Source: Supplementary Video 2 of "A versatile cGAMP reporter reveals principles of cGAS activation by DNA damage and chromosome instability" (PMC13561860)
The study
The authors build a FRET reporter for cGAMP, the small molecule made by the DNA sensor cGAS when it is activated, and use it to follow cGAS activation in single living cells. The reporter is the cGAMP-binding domain of mouse STING between mTurquoise2 and YPet; FRET rises when cGAMP binds.

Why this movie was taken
MCF10A human breast epithelial cells stably expressing the reporter were grown to a fully confluent monolayer and transfected with plasmid DNA (1.33 µg/ml), with the transfection reagent cut fourfold so that few cells take up DNA. Imaging (spinning disk, 20x objective) began immediately after transfection. Colours run from dark purple to yellow; brighter presumably means more reporter FRET, but no colour key is given. The picture is one large area that appears to be stitched from tiles; the dark grid is probably a stitching artefact. The printed clock runs from 00:00 to 16:00 (h:min), 97 frames. Scale bar 500 µm.

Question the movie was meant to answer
When only a few cells receive DNA, where and when does the reporter signal change across the monolayer, and how does it behave over time?

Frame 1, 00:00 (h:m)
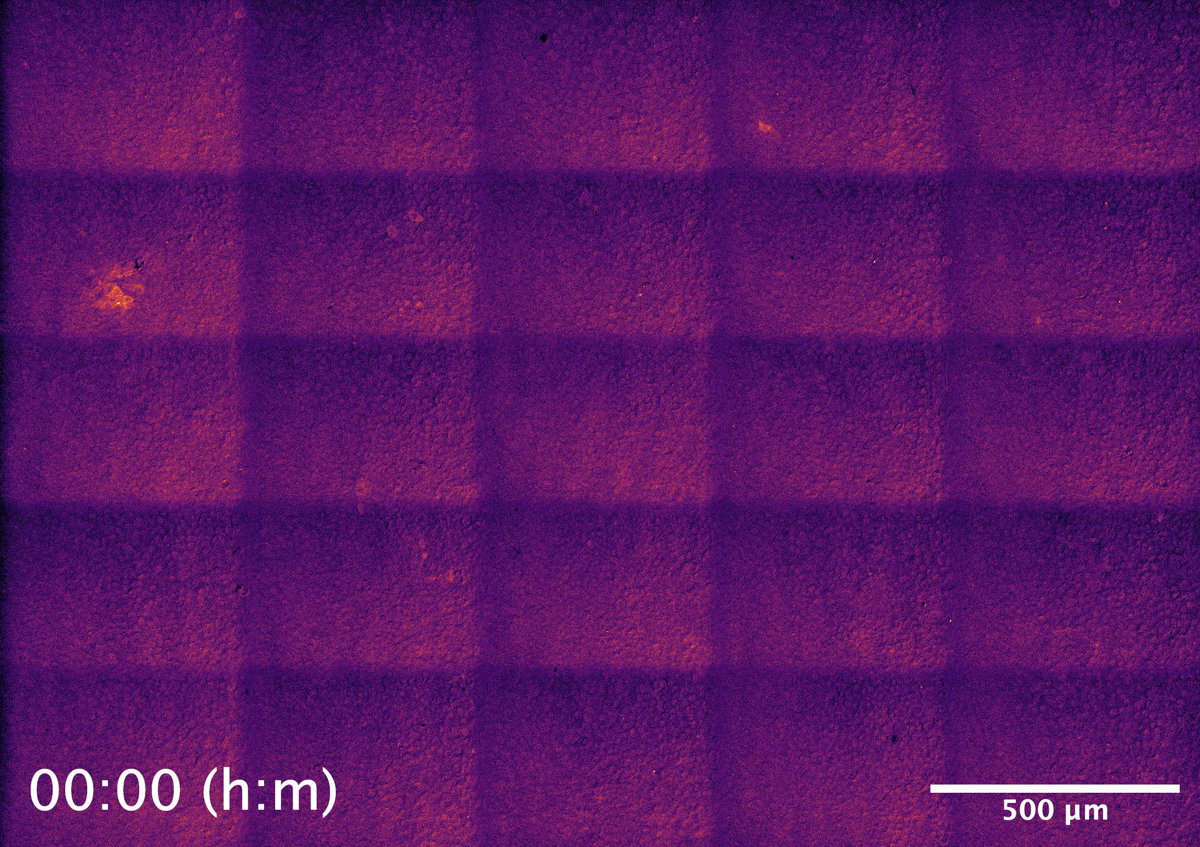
The MCF10A cells form a continuous epithelial sheet, and nearly all of it is at baseline: tightly packed cells fill the field with low, similar reporter signal. Shading repeats in every tile, so it should not be read as differences in cGAMP.

Each cell carries its own sensor, a STING cGAMP-binding domain between mTurquoise2 and YPet, whose FRET rises when cGAMP binds. Normally cGAS stays quiet because DNA is kept in the nucleus and mitochondria, and nuclear cGAS is held inactive on chromatin. Plasmid reaching the cytosol should let cGAS join ATP and GTP into cGAMP, which activates endogenous STING. In other epithelia, cGAMP also passes to neighbours through connexin gap junctions, or is exported and taken up again. With few cells receiving DNA, the test is whether a response stays in single cells or spreads through the sheet, and how long it lasts.

A few cells already stand out, chiefly a cluster roughly 100 µm across, plus scattered single cells. Transfection has only just happened, so plasmid-driven cGAMP is an unlikely cause. These cells may be stressed or dying, piled up, expressing the reporter abnormally, or already holding cGAMP; one frame cannot tell. They are the background against which new responses must be judged.

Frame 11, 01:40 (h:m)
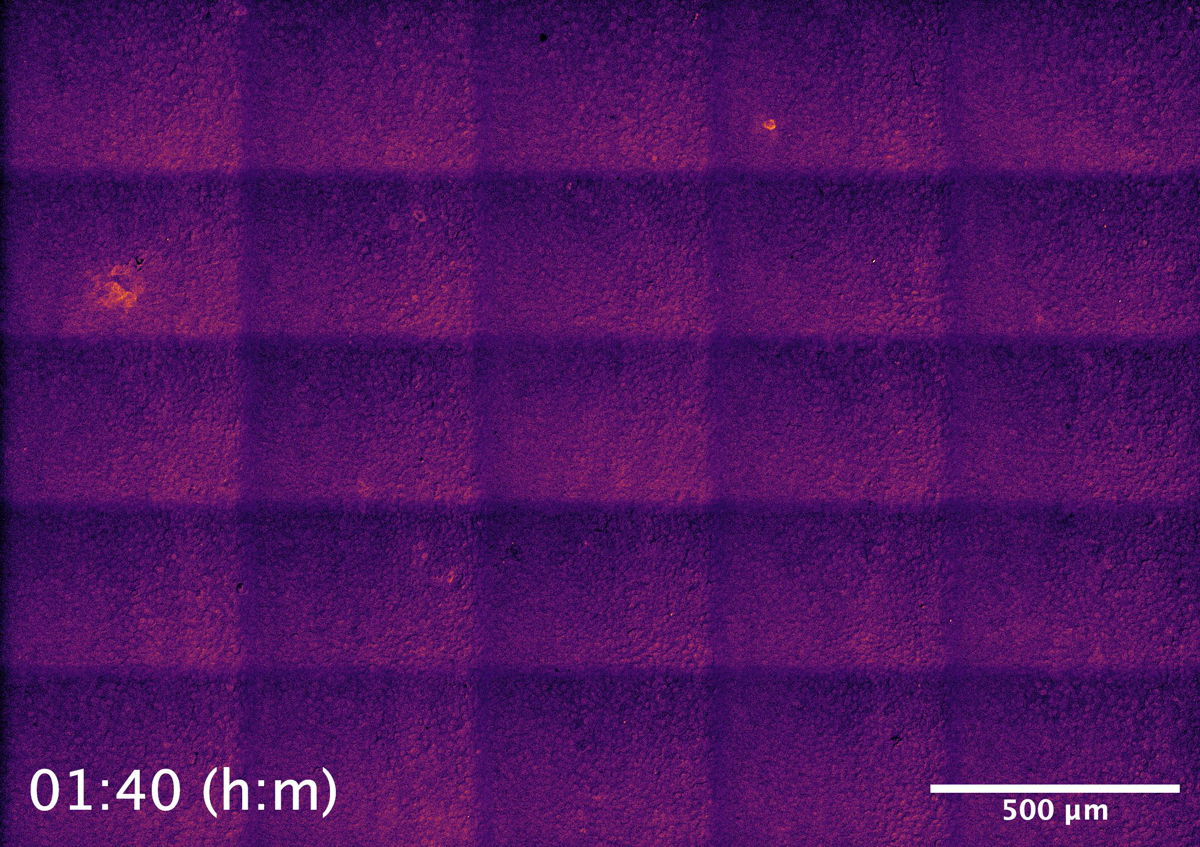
The sheet is still in the lag before a cGAMP response: by 1 h 40 min no new group of high-FRET cells has appeared, and baseline, after a small early rise, has fallen by about a seventh. The fall is shared by every tile, so it more likely reflects bleaching or the culture settling after transfection than cells losing cGAMP. DNA complexes probably still have to settle, be endocytosed and escape endosomes before cGAS can meet plasmid in the cytosol, so silence here does not mean that no cell has taken up DNA. A brief rise around 01:10 stops exactly at one tile's edges and is gone ten minutes later, so it is not a tissue response.

The original bright cluster persists with only small internal rearrangements, and its neighbours do not brighten. That makes a fresh, spreading cGAMP source less likely and favours abnormal or stressed cells, though a steady, poorly coupled source remains possible. One isolated bright cell has drawn in from an angular shape to a compact, rounded one, as dying or dividing cells do; its stronger signal could therefore reflect rounding rather than cGAMP.

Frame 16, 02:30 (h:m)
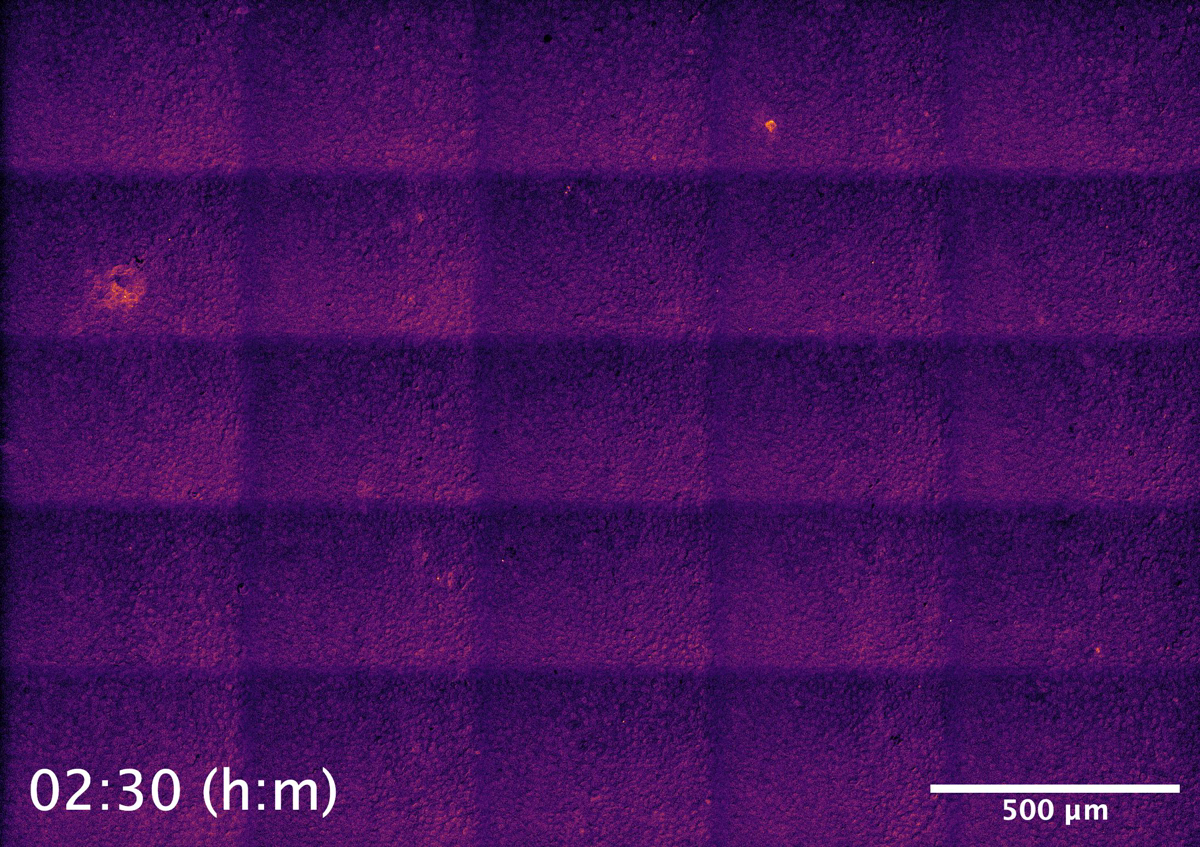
The monolayer is still without a spreading cGAMP response at 2 h 30 min, while baseline keeps falling evenly and is now about a quarter below its start, as photobleaching or settling after medium change might cause. Any cytosolic plasmid has not yet raised cGAMP enough to register in a patch of cells.

One small candidate has appeared: a cell-sized bright spot in a previously quiet region near the sheet's far lower side shows from about 02:00 and is still there at 02:30, so it outlasts the frame-to-frame flicker. Its neighbours remain at baseline. It could be a first cell making cGAMP, but a dying or rounding cell would look the same; a ring of rising neighbours would favour cGAMP.

The original cluster keeps its extent, but a dark centre roughly 10 µm across has become distinct where only a dim cleft lay between its bright cells, perhaps a gap or a dead cell being expelled. This fits local damage or crowding better than an expanding signal. The isolated compact cell stays bright, which makes division, usually finished within about an hour, less likely.

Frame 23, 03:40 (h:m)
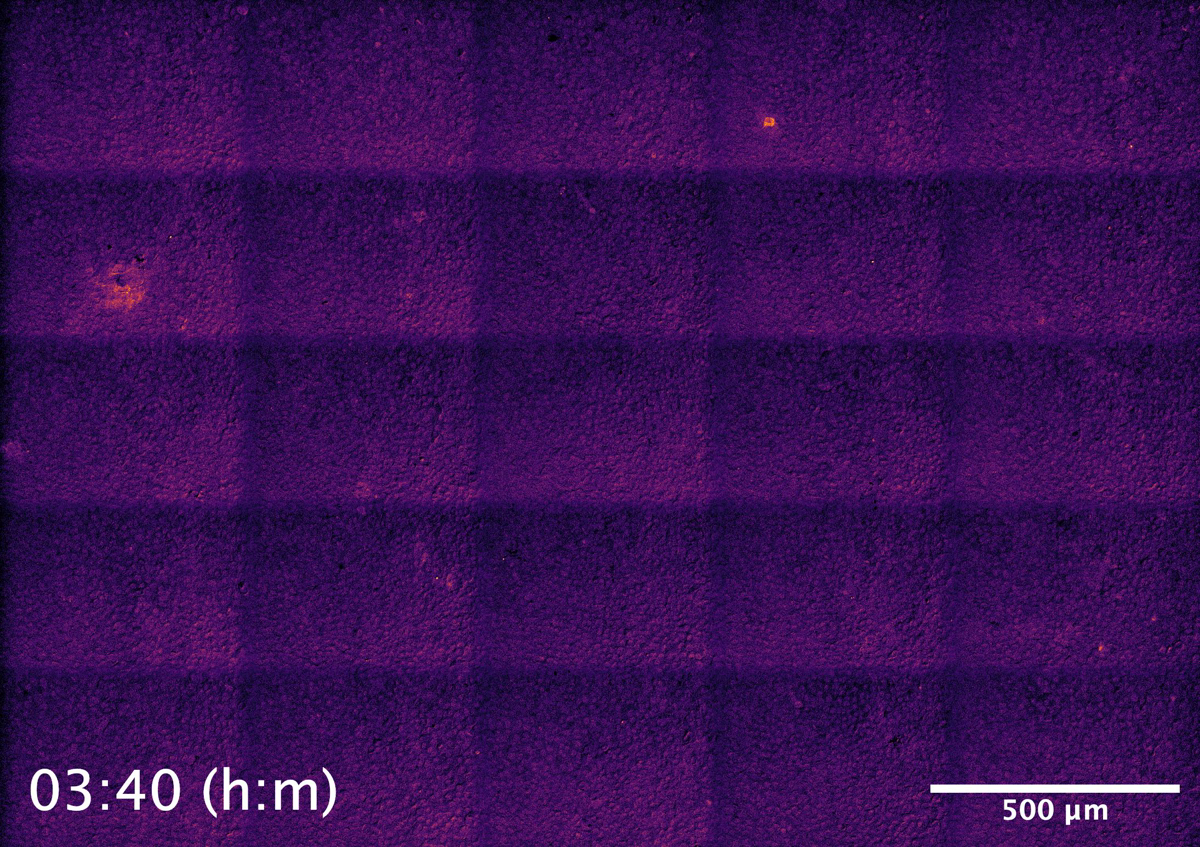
The sheet is still mostly quiet at 3 h 40 min, but one patch at the left margin of the imaged area now behaves more like an early cGAMP response than anything before it. A faint mark there at 02:30 has become a small group of modestly raised cells, roughly 50 µm across, visible through the last several frames. Several adjoining cells rising together would fit one DNA-positive cell supplying cGAMP to its neighbours, though the field edge hides part of the patch and local crowding could look similar. Continued outward growth would be the stronger evidence.

The cell-sized candidate near the far lower side persists without recruiting neighbours, so cGAMP spread from it looks less likely; a dying cell or one poorly coupled to its neighbours remains possible. The original cluster keeps its extent, and its dark centre has not shrunk, so a gap or dead cell there remains unresolved. The isolated compact cell is still bright and alone. Baseline fell further until about 03:00 and has nearly levelled off, so there is no sheet-wide rise in cGAMP.

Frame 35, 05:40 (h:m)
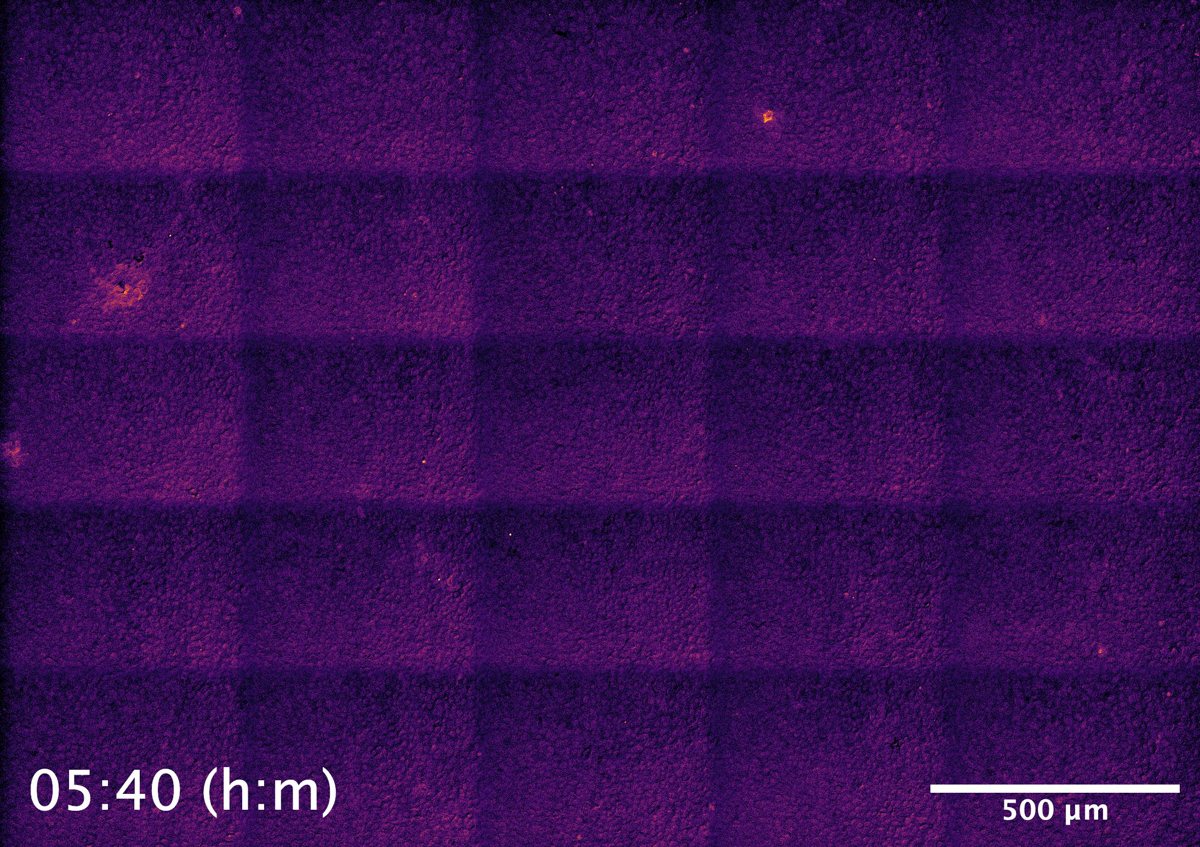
The patch at the left margin is strengthening: over two hours the rise of its few cells above baseline roughly doubles, while the group stays roughly 50 µm across. A sustained rise shared by adjoining cells still fits cGAMP made in one DNA-positive cell and passed to its nearest neighbours. Growth in intensity with little outward spread would mean that supply is small, or that cGAMP is held, diluted or exported before travelling further; cGAMP breakdown is known outside cells, where ENPP1 acts, but no hydrolase inside cells had been reported [PMC9173814]. Local crowding or damage remains possible, and the field edge hides part of the group.

The original cluster still has its dark centre, little changed in size, so repair of a gap there is not yet evident. The far lower candidate persists at about the same strength without recruiting others, which keeps the case for it as a spreading cGAMP source weak.

Several pinpoint bright spots, much smaller than a cell, have appeared mid-sheet, one persisting since about 04:20. They are probably dying-cell fragments or aggregates, since the cells around them stay at baseline.

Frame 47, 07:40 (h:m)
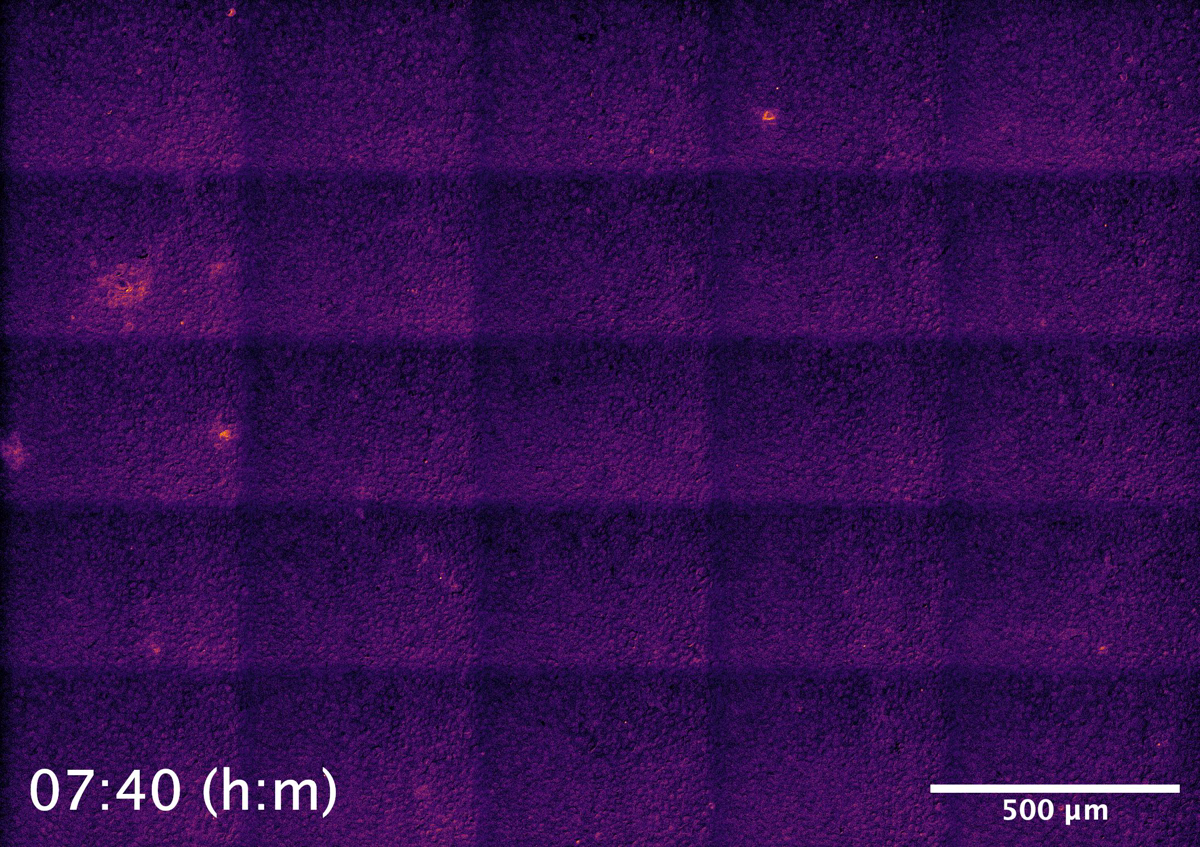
New local sources are switching on one at a time rather than across the sheet, as expected if few cells receive DNA and each copes with endosomal escape on its own schedule. The clearest appears between 07:00 and 07:20, in quiet epithelium below the original cluster. By 07:40 it has a very bright core of about one cell with a faint raised rim, which would fit a cGAMP-making cell beginning to supply its neighbours. A dying cell could also look like this, so the rim must widen to decide.

A smaller spot toward the lower left persists from about 06:20, and a weak multicellular patch beside the original cluster from about 06:40.

The left-margin group has stopped brightening but has gained a few cells, lengthening from about 55 to about 75 µm, as if cGAMP were now being shared outward about as fast as it is made. The original cluster's dark centre is somewhat smaller but still open, so gap repair is at most partial, and its signal slowly weakens. The compact bright cell still has no responding neighbours.

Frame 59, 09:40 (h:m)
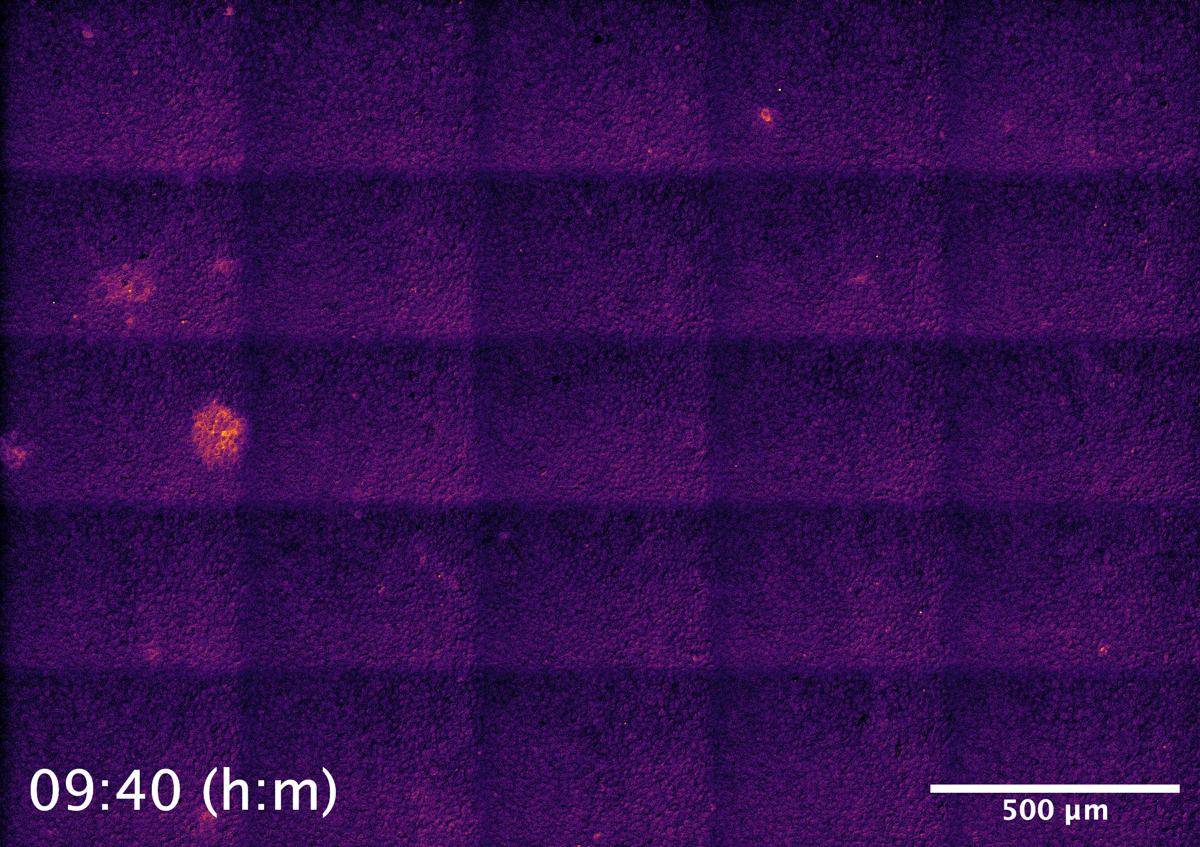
The sheet now contains a spreading response: the source that lit below the original cluster has recruited dozens of neighbours. Its one-cell core became a rounded patch by 08:40 and spans roughly 110 by 140 µm at 09:40, its edge advancing fastest in the first hour. A single dying cell no longer explains it; cGAMP made in one DNA-positive cell and handed from cell to cell does. An elongated arm of cells lit ahead of the cells beside it around 08:00, as unequal coupling between neighbours would produce. Free cGAMP would cross this distance in seconds, so an advance over hours suggests that junctions, binding to STING and reporter, or continuing supply set the pace.

The compact, fairly sharp boundary favours gap-junction transfer over release into medium, which should dilute and scatter the signal, though local uptake remains possible. Strong signal across the patch, uneven between cells, suggests production is still outpacing loss.

A new multicellular focus rises at the lower-left margin of the imaged area from about 09:00, partly hidden by the clock, and is about 60 µm across by 09:40. Weaker groups appear at mid-right from about 08:40 and at upper left by 09:40. The left-margin group holds its signal without growing, and the original cluster does not expand, so other sources are still small.

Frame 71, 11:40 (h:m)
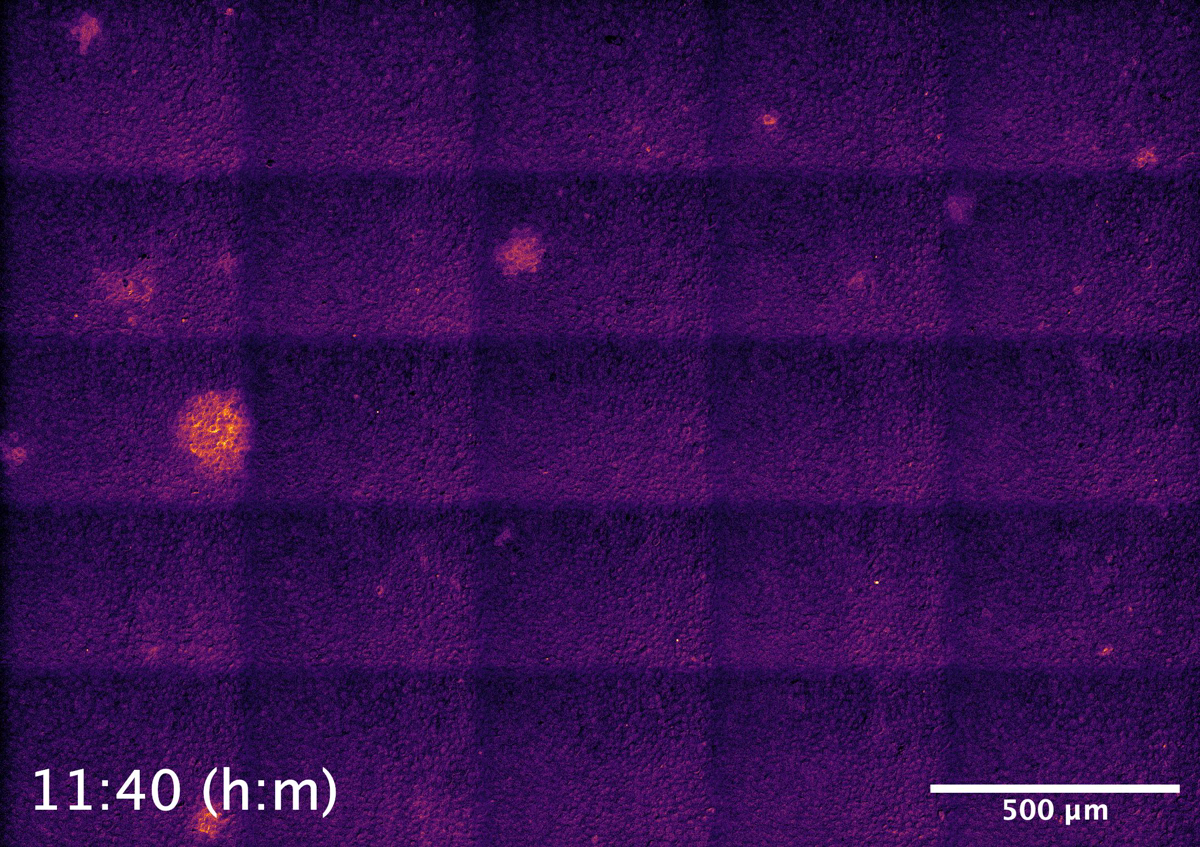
Spreading is now a repeated behaviour of the sheet, not a peculiarity of one source. A second focus, in quiet epithelium above the middle, is visible as a few raised cells at 10:00 and spans about 100 µm by 11:40. Its cells are dimmer and more even than those of the large patch, as if less cGAMP were being shared through well-coupled neighbours. The focus at the lower-left margin brightens and widens to about 90 µm, and the upper-left group has grown to roughly 70 by 85 µm. Further groups appear at upper right from about 11:00 to 11:20, fitting staggered DNA escape.

The large patch reaches roughly 150 by 175 µm. Its radius advances more slowly than in its first hours, but its area still grows at a broadly similar rate while the interior stays bright. Continued production could do this, since each new ring contains more cells to fill; a tile seam obscures the right edge. Inside it, one cell about 30 µm from the first-lit cell stands out as a very bright ring by 11:20; it may be a recruited neighbour with unusually high signal, or a second source. The original cluster does not expand and dims slightly.

